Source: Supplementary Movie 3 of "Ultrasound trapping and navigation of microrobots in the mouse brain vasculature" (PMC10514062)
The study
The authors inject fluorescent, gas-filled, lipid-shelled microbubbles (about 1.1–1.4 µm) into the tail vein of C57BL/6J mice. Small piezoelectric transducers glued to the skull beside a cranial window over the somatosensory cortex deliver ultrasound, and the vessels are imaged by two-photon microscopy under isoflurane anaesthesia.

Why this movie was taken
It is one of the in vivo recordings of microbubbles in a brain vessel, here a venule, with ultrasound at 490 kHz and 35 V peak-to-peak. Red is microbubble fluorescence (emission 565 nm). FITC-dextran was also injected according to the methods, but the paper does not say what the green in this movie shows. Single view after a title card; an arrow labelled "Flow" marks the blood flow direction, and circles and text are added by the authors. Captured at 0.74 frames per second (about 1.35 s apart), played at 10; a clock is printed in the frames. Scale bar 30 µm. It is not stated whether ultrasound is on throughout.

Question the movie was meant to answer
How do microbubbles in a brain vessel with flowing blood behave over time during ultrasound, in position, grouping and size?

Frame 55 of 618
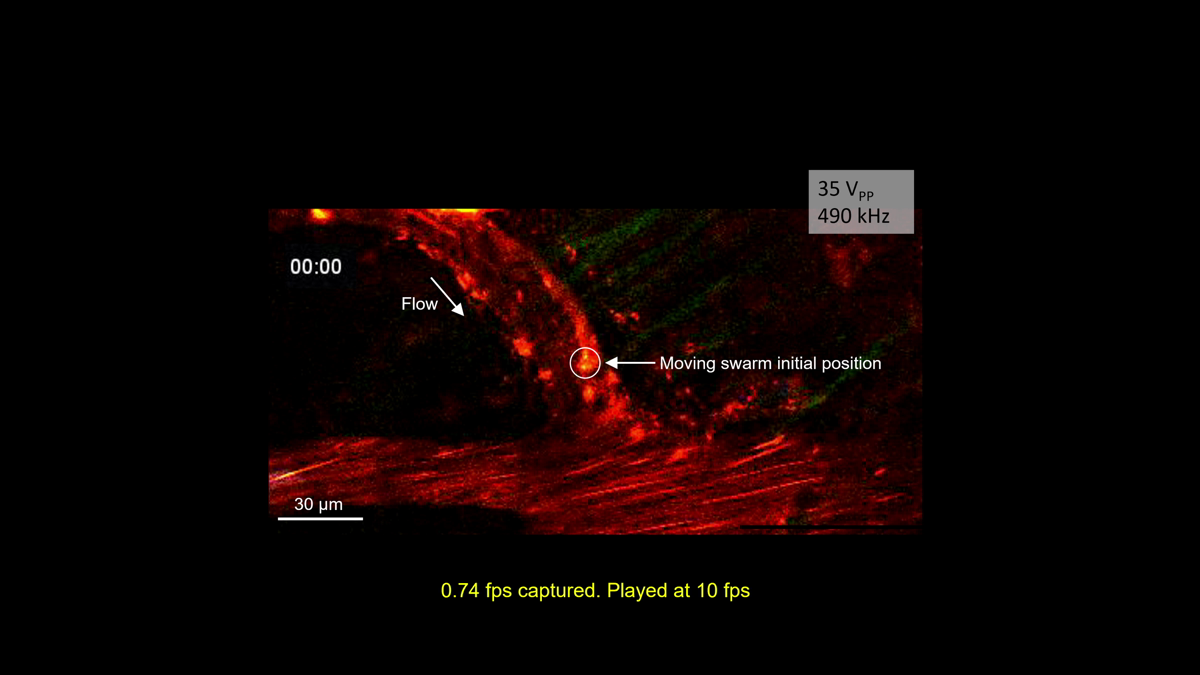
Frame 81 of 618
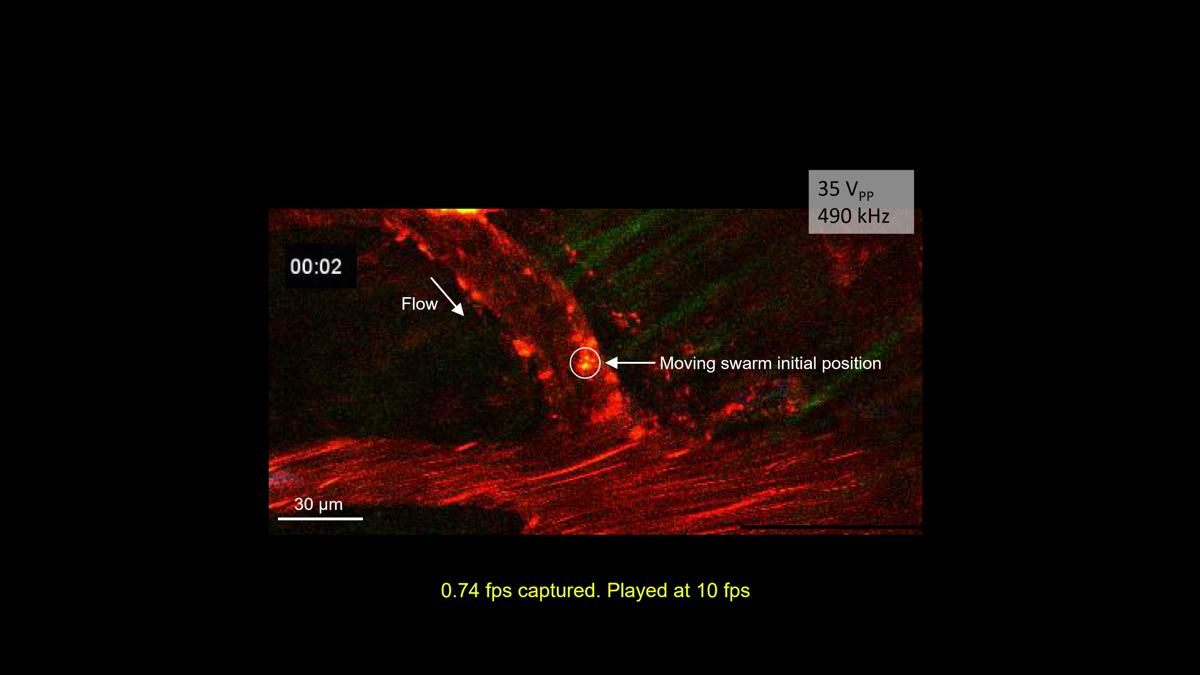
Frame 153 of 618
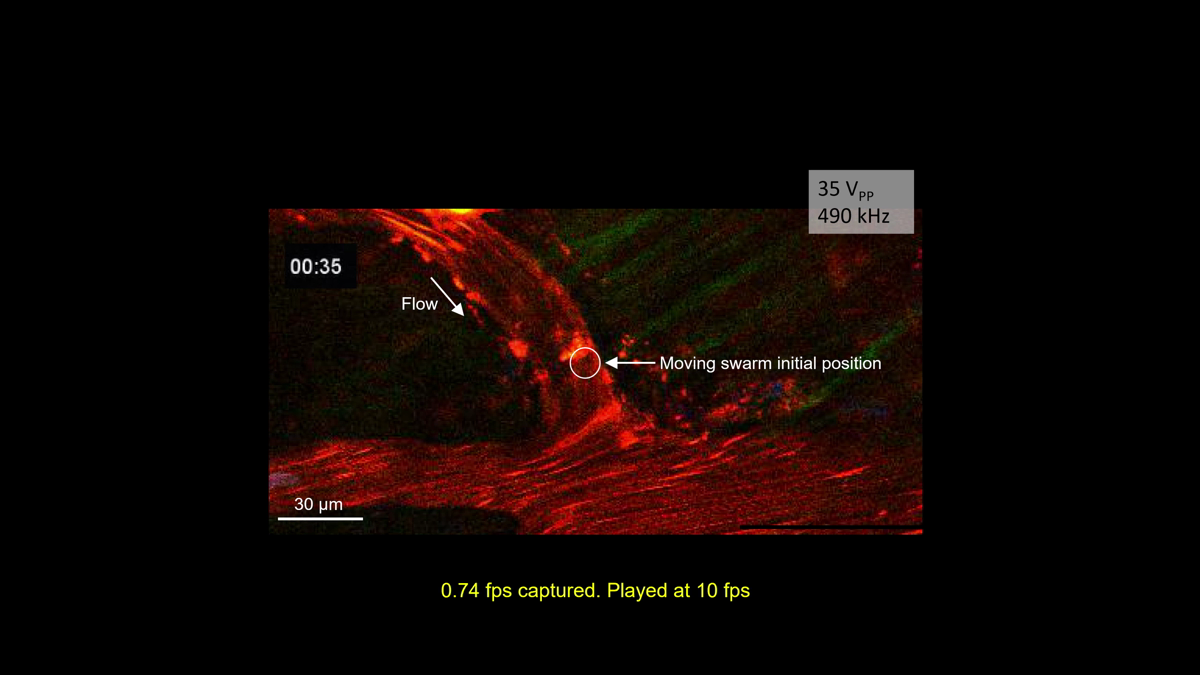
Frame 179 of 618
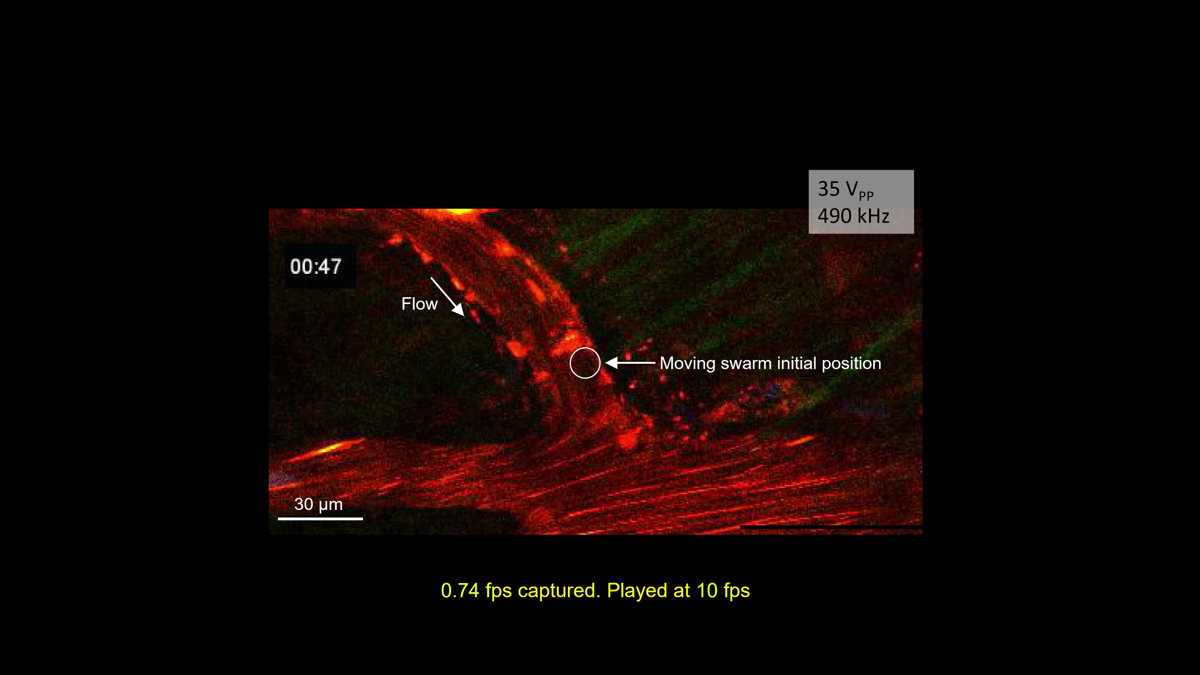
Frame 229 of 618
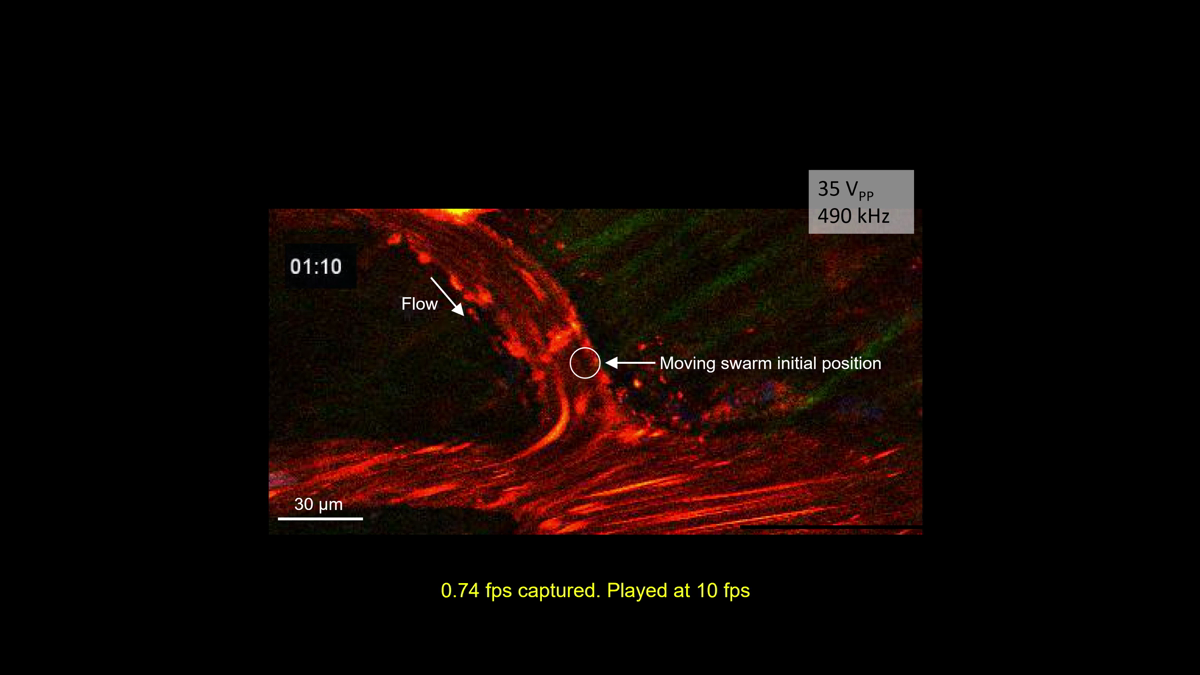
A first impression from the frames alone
The upstream-moving body behaves like a crawling, bubble-laden cell as much as an acoustic swarm. Seen: the body moves about 21-22 µm against flow in bouts separated by long holds (fast to about 65 s, hold to about 130 s, further steps later). It stays close to one cell diameter for most of the movie and ends as a few discrete spots in a 7 by 11 µm outline (frames 518, 535, 570). Large bubble streams pass within micrometres without lasting capture (frames 297, 380). Small spots ahead of it keep a nearly constant distance. Established: some leukocytes can crawl along venular endothelium, even against flow, at micrometres per minute, and phagocytes take up lipid microbubbles. Inference: a leukocyte carrying bubbles would explain the steady size, graininess, bouts and poor capture. A swarm at the balance point between acoustic force and drag could also move in bouts. The movie does not separate them, and I still lean weakly to acoustic transport.

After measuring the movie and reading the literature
"Bubble swarm" may be a crawling blood cell
In a movie shown as ultrasound driving a bubble swarm against the blood flow in a mouse brain vein, the marked body moves in bouts and changes shape, and similar dye-bright grains move outside the vessel, so it could be a crawling white blood cell carrying bubbles or dye, but neither a cell label nor an ultrasound-off recording exists to prove it.

No recording here has a leukocyte label or an ultrasound-off period, so what drives the body is untested. What follows is shape, size and company, from one body in this movie and one in Movie 2.

A crawling leukocyte holds the vessel wall, extends its front and draws in its rear, and can go upstream. A bubble swarm should gain bubbles and disperse when sound stops. The body here travels about 20.5 µm upstream in 226 s, 5.4 µm/min, with static tissue shifting at most 0.4 px. It moves in bouts. During the long hold the front advances about 5-6 µm with the rear nearly fixed, then the rear catches up and the body shortens from about 11 to 7 µm. This is one episode, and signal in the measured band nearly doubled over it, so bubble capture or a turn of the body could give the same trace. Signal was still 24% above its start before annotation covers the body. The first reader's steady size is therefore not established, and the authors' growth is not excluded. Spots ahead at constant distance were not confirmed.

Beside the vessel, in tissue with no visible red plasma, grains move. Eight of 39 track fragments went at least 5 µm, at 5-18 µm/min; 20 of 39 moved less than 3 µm. Motile cells with dye explain this more readily than free bubbles. But all eight head right or down, fragments are not cells, and their movement does not identify the marked body.

In Movie 2, one of three other movies opened, the body moves with a dark zone ahead (68-75 against 113-152 in the plasma edge) and a leading spot 14-21 px away, from 44 to 64 s. A cell body excluding dye fits; a moving dent in the wall is possible. That body covers about 7 µm in 20 s, fast for crawling. The dark-zone test was not done in this movie. Movies 1 and 4 were viewed, not measured, and Fig. 7b shows a path completed within 6.7 s that looks too fast for a crawling cell.

The paper presents the event as navigation with growth, states that swarms disassemble without ultrasound and does not mention leukocytes. A reviewer asked why only one swarm moves. Leukocyte responses to ultrasound with microbubbles in brain vessels and upstream neutrophil crawling are published. Only the rereading of this body would be new.

I put a laden crawling leukocyte at about 55%, a pure acoustic swarm at 28%, and a mixture at 14%. A leukocyte label with ultrasound switched on and off would decide.

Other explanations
Pure acoustic microbubble swarm near the force-drag balance, about 28%. For: signal increase of up to about 50% during travel and 24% before masking, in vitro propulsion, stated disassembly with ultrasound off, cluster size rising with voltage. Against: moving grains outside the vessel, neighbouring wall bodies that do not travel, Movie 2 dark zone.
Bubble-laden leukocyte helped or pushed by sound, about 14%. For: joins both sets of evidence. Against: body and tissue grains head in nearly opposite directions, although a standing field could do that; not separable here.
Drift, focus or display artefact for the displacement, about 3%. Against: static tissue at most 0.4 px, wall bodies at most about 4.3 µm. Focus, path band and annotation do limit the size and length readings.

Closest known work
Nearest, PMC7778596 (opened): two-photon imaging of rat brain after focused ultrasound plus microbubbles; labelled leukocytes adhere, transmigrate, crawl in the paravascular space of one venule, at times in a different direction from flow, and swarm outside one arteriole. Same: ultrasound, microbubbles, brain vessels, cells inside and outside. Differs: labelled cells, rat, luminal adherent cells averaged 1.35 µm/min (about 4 times slower than this body), no bubble-swarm reading. Left as new: only the proposal that a published 'microswarm' is such a cell.
PMC10503216 (opened): in vitro, 50% of control neutrophils with a distinct crawling phase of at least 20 µm crawl against flow, ICAM2-dependent. No brain, bubbles or ultrasound.
PMC10514062 (source, opened): same event, read as acoustic navigation.
PMC12936041 (listing only, not opened): deliberate microbubble-neutrophil conjugates in vitro.
Uptake of lipid microbubbles by phagocytes is recalled knowledge; its primary paper was not found.

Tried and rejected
Fixed-threshold tracker lost the body in dim phases; replaced by peak following and a path kymograph. Phase correlation failed once on a software argument, rerun. Left-wall phase correlation gave a slow downward shift of up to 3 px plus jumps; not used because that patch includes flowing lumen. Hand-seeded tissue followers jumped between objects or ended on annotation, so the linker was used. Movie 2 readings before 44 s dropped: the body search touches the circle outline and the leading-spot search sits at its window edge.
Corrected on rechecking: wall-body limit is 4.3 µm, not 3.7; Movie 2 spacing is 14-21 px, not 13-17; 'several directions' narrowed to right and down; 'no lasting growth' withdrawn.

